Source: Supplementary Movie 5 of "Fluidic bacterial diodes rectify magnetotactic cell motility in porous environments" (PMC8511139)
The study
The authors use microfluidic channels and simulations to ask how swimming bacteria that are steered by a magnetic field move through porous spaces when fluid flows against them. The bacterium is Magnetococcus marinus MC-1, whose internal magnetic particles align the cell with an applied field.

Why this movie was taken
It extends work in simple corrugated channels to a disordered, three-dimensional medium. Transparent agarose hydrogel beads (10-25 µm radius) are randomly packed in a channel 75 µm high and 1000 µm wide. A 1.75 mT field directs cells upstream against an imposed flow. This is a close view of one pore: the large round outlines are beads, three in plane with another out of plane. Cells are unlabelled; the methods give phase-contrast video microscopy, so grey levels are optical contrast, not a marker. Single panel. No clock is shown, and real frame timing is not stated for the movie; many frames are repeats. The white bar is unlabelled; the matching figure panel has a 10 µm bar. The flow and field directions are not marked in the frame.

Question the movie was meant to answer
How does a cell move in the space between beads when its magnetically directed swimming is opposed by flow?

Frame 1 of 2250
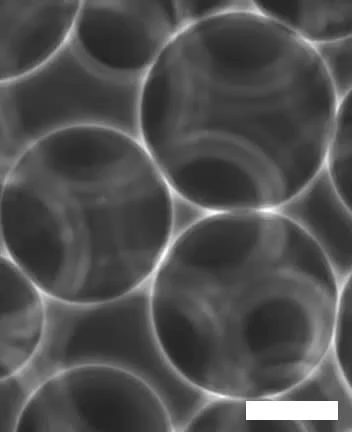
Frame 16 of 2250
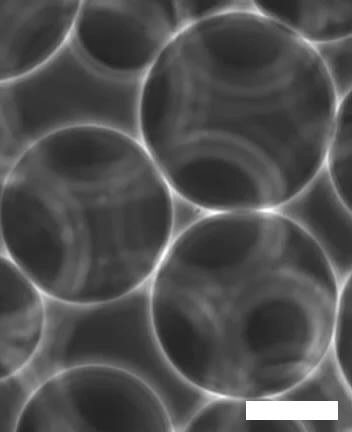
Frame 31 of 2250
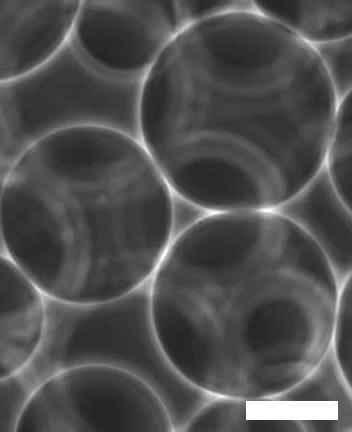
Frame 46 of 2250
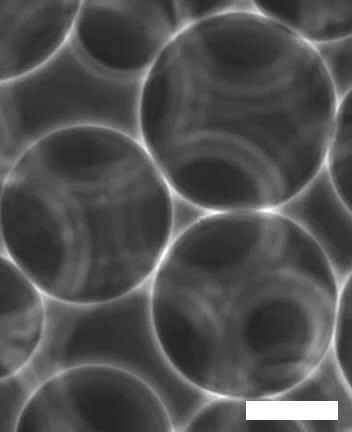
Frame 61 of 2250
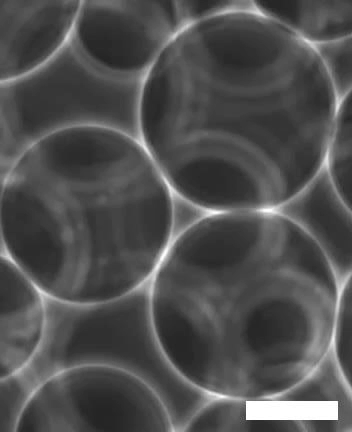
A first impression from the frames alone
The cell is nearly locked along the corner axis but free to roam from bead to bead. Seen: in the frames where the cell can be found (16, 129, 193, 257, 321, 385, 514, 706, 1283, 1476, 1604, 1861), it lies within roughly 1 µm along the line into the corner (on a 10 µm bar). Its bead-to-bead travel is about 3 µm or more. It uses the half of the gap nearest one corner, and none of the sampled frames shows it near the third bead. Inference: thrust and flow may balance along one axis, giving a stable stall position, while position across that axis is neutral or unstable. The trap would then hold the cell in one direction only. A simple steric pocket would also limit travel into the corner, but it would not explain why the cell avoids the open side of the gap.

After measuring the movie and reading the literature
Trapped bacterium wobbles sideways, held in both directions
One magnet-steered bacterium held between gel beads wandered about 1.7 times more across the line into a narrow corner than along it, but it was pulled back in both directions, other trapped cells mostly lack this shape, and the paper's own map of this cell shows it also reaching the side of the gap that it seems to avoid in the movie.

The deciding tests cannot be run: no flow-off, field-off, rotated-field or dead-cell movie exists for this pore. What follows is one cell in one pore, and any mechanism is inference.

The first reader proposed that the cell is locked along the line into one corner but free to roam from bead to bead. Tracked in 561 of 563 decoded frames, it does wander more across the corner axis than along it, 1.7-fold (95% 1.26-2.16), whichever of five other tracker settings is used. It stays on the corner side, about 19 px or more from the third bead's edge, and cell images pasted beside that bead were nearly always found. 'Locked' is too strong: 83% of positions fall in a narrow band, and the cell twice moves deep into the corner.

The 'free' half fails. The cell is pulled back on both axes, and after correction for tracking noise the sideways pull is at least as strong as the axial one. Its sideways position swings with a period near 80 file frames, and its axial position follows after a delay. Surrogates do not reproduce either, and both appear in all three thirds of the movie. In 29% of frames the cell overlaps a bead outline, so it probably passes above or below the bead plane.

The shape does not generalise. In the corrugated-channel trapping movie the pooled cloud is wide across the field, but that comes from adding cells together: 228 single tracks have a median ratio of 1.04, and only 44 reach 1.7. In the other packed-bed movie none of ten active sites is elongated this way, and the published tracks there look roughly round. Pore geometry may be enough to explain this cell.

The best reading remains a noisy three-dimensional orbit of the kind the authors propose, with the bead walls helping. A pure corner pocket is a serious rival. Field-driven bacteria lodge in corners between pillars, and the source's simulations show wall pinning when the field is tilted. Since the corner seems to point along the field, directed swimming alone would keep the cell off the open side.

The source paper already plots this cell. Fig. 4c shows a cloud taller than wide and brightest near the corner side, but about twice as broad as in the movie and reaching the third bead. Either the movie samples a quieter stretch or an overlay is scaled differently. The scale bars also disagree by about 1.6-fold, so micrometre values are unsafe.

What is left as new is small: the sideways swing and its lag, in 1 of 1 cells.

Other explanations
1. Steric corner pocket, field-driven, flow secondary: about 30% as sole cause. For: PMC12045620 reports magnetotactic bacteria held in corners between pillars by the field; the supplement names steric trapping, and Supplementary Fig. 7 shows simulated cells pinned at walls when the field is tilted. It explains why the cell avoids the open side, contrary to the first reader. Against: mean x does not peak at mid-gap as a wedge would give, and y oscillates; but the pore is 3D, so this is weak.
2. Axial balance with neutral or unstable y (first reader): under 5%. Against: y pull-back at least as strong as x, after noise correction. No flow data, so a balance along x is untested.
3. Tracking, drift or compression artefact: under 3% for the anisotropy. The partly saturated corner may worsen localisation.
4. Short sampling explains the third-bead avoidance: likely. Fig. 4c, same cell over 6.5 min, is about twice as wide on both axes (by eye). A mis-scaled overlay is the alternative; it could not be resolved.

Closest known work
PMC8511139 (source, opened): same cell and its 2D density; left over are the per-axis pull-back, the sideways swing and its lag.
PMC12045620 (passages read), nearest independent paper: magnetotactic bacteria trapped in corners between pillars by the field, fewer when it is lowered; no opposing flow or single-cell axis statistics in the passages read.
PMC8092623 (passages read): M. marinus rebounds off walls and changes z-plane without flow, a possible source of sideways motion.
PMC9365388 (passages read): magnetic and wall torques shape tracks of MSR-1 in closed traps.
PMC12440351 (not opened, listing): multicellular magnetotactic bacteria in an artificial pore space.
PMC6668461 (not opened, listing): oscillatory rheotaxis of E. coli at surfaces.

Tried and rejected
Missed detections near the third bead: rejected. Scene drift: rejected. Apparent y pull-back from localisation noise: rejected with a lagged instrument. Tracker dependence: rejected, 5 variants. Negative y autocorrelation as AR(1) chance: rejected. Wedge-shaped x given y: not seen. Rotation sense from focus: inconclusive. My earlier claim that Movie 2 repeats the shape: withdrawn, because it came from pooling cells. Repeat in Movie 4: not found. Speeds: not attempted; no clock and conflicting bars.

